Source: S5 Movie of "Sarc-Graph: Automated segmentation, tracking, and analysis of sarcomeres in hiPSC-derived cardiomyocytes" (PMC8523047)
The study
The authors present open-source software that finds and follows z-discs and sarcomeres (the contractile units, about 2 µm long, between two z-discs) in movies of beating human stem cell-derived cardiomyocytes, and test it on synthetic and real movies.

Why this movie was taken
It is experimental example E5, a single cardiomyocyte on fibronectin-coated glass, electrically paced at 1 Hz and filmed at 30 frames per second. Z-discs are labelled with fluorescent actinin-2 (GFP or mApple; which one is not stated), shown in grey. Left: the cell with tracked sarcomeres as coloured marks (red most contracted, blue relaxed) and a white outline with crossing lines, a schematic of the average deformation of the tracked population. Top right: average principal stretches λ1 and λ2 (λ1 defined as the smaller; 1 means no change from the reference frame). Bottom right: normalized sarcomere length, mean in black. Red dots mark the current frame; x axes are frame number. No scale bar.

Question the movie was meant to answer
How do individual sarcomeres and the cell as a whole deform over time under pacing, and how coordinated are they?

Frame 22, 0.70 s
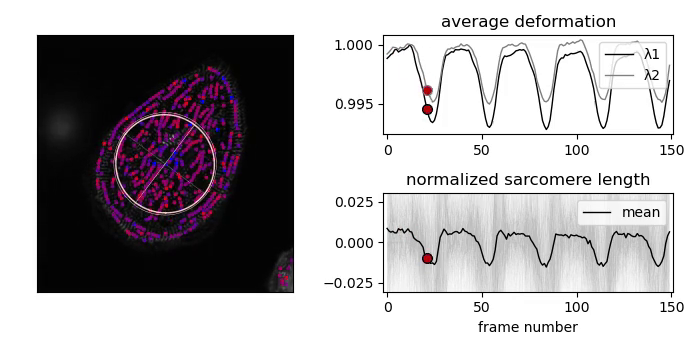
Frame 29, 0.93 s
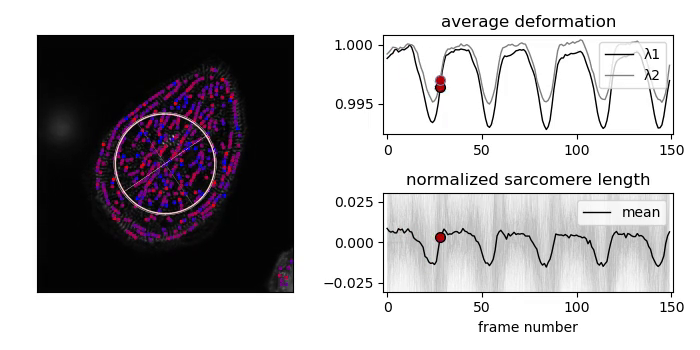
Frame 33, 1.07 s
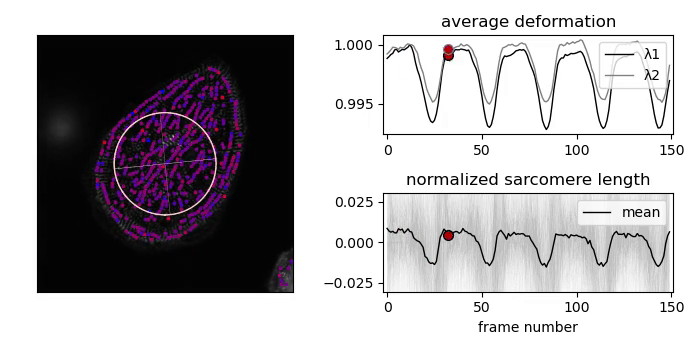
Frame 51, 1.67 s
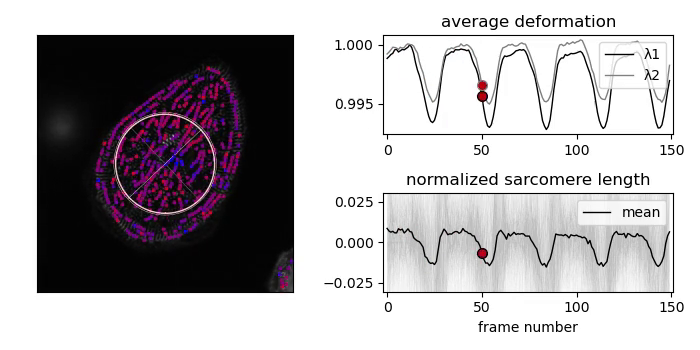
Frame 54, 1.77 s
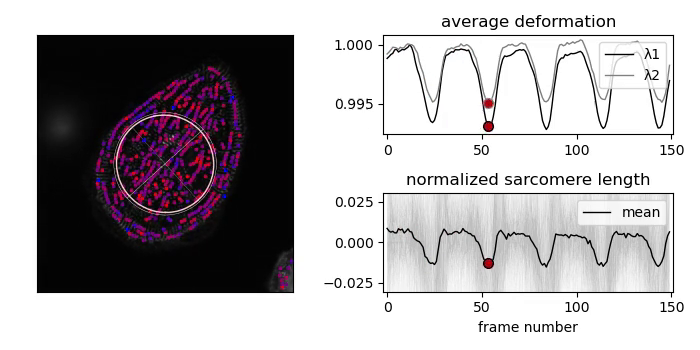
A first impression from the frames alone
Central sarcomeres contract first and are then stretched; the order repeats, but is weaker in the fourth beat. Seen: early in systole (1.53, 2.54, 4.54 s) a short central strip is among the most shortened groups, while sarcomeres toward the nearer long margin are long. By 1.67, 2.64–2.67 and 4.67–4.70 s the strip is among the longest and its surroundings have shortened. The strip is short again during relaxation (1.93–1.97, 2.97, 4.94–4.97 s). It is therefore nearly in antiphase with the cell average for part of each beat. Repetition at fixed phase and place argues against random localisation error. Inference: these sarcomeres activate early but are weaker than later neighbours, or they are loaded through a stiff inclusion. The strip borders an oval without tracked z-discs that could be the nucleus, although no nuclear marker is present. Early local calcium release near the centre could also start it.

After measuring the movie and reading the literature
Central sarcomeres shorten first, then get stretched
In one paced stem-cell-derived heart cell on stiff glass, a small central patch of contractile units shortens before the rest in all five filmed beats, is longer than at rest while most of the cell contracts, and shortens again as the cell relaxes.

What could not be tested comes first: neither force, calcium nor height was recorded, the raw movie was not supplied, and the cause is therefore inferred. One test also came out against the finding: rolling the beats against one another gave a reversed area as large as that observed in more than 5% of draws. That test ignores repetition beat by beat, so I ran two that do not.

In this one cell, a small central patch keeps its own timetable in 5 of 5 beats. It shortens at phase 14-17 of the 30-frame beat, when the cell average has barely moved; by phase 20-22 it is longer than at rest while most of the cell contracts; during relaxation it is short again. Of 630 small blocks, 10 reverse in this way in at least four beats, and all 10 form a single cluster. Marker positions, without colour, agree: the strip's ends approach by 3-5%, separate by 1-5%, and approach again. None of 2,000 random segments elsewhere does this. The stretch in beat 5 is only just above scatter. The weaker fourth beat is seen in colour only, and I do not keep it.

By colour, E3 shows strong exchange between neighbouring blocks and E4 shows patches; E1 shows little and E2 none. That is 3 of 5 movies including this one, so it is not general.

The best reading is a mechanical tug-of-war, because the cell as a whole shortens by under 1% and sarcomeres just below the strip shorten while it lengthens. Against a simple version, the strip narrows when it shortens and widens when it lengthens. Tilt out of focus therefore stays open, although a fibre longer than at rest would require a tilted resting position. Early central calcium could start the sequence but would not explain the stretch. The dark oval is not identified.

The source paper reports low synchrony for this cell, and Fig 9 contains the blue strip in one frame without comment; Fig 1 shows the same cell near peak contraction. The order is not described. The nearest paper opened, PMC13574337, already reports tug-of-war, systolic overextension and more static behaviour on stiffer supports. The ratio here, 0.16, points the same way, with coarser units. What remains new is the spatial form: a two-dimensional patch of several sarcomeres with a fixed order. It is a new case of a known kind.

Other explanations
(1) Out-of-plane tilt or lifting of the centre, about 0.15. For: same-sense width change; the bright patch beside the strip dims about 10-15% in late systole; the paper warns of out-of-plane error. Against: no intensity step when the strip reverses; being 4% longer than at rest would need a resting tilt of about 16 degrees that flattens mid-systole, which is possible but not seen. Not excluded: there is no z information.
(2) Early calcium or activation at the centre, about 0.08 as sole cause. For: the strip is the earliest coherent shortening. Against: no clear outward front in the onset map, but 33 ms frames could not resolve one; it does not explain the later stretch. Synchronous local calcium with asynchronous sarcomeres is reported for rat neonatal cells (review PMC11327019).
(3) Tracking error, about 0.05. Against: 5 of 5 beats, one cluster, agreement with positions. Colour and positions share z-disc detection; the raw movie was not available.
(4) Load passed through a nucleus or stiff inclusion: about 0.2 as a contributor to the tug-of-war; the oval is unidentified.

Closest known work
PMC13574337 (opened): hiPSC-cardiomyocytes on 5-85 kPa gels; tug-of-war, several shortening and lengthening phases per beat, overextension late in contraction; heterogeneity 'increasingly static for stiffer substrates'. Same: multiphasic exchange, and repeatable behaviour on stiff support. Differs: single sarcomeres along lines in patterned cells. Left as new: a two-dimensional patch with a fixed early-short, late-long order.
PMC11327019 (passages): review; some sarcomeres are stretched in systole and shorten in diastole in mouse heart; contribution varies between beats.
PMC6485312 (passages): hiPSC-CM sarcomeres do not contract in synchrony; no spatial order in the passages read.
PMC13542557 (abstract only): neighbour phase switching in heated rat cells.
PMC10355805 (Li 2023): not readable.

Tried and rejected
Map script failed on array shape, fixed in a check. Rolled-beat area null was not significant; replaced by per-beat spatial and random-segment tests, which pass. Far-side flow gave outliers (+11% in beat 1) and was dropped. No activation front found, with time resolution too low to exclude one. 'Weaker fourth beat' dropped, as positions do not show it. Focus check by patch brightness is weak evidence.

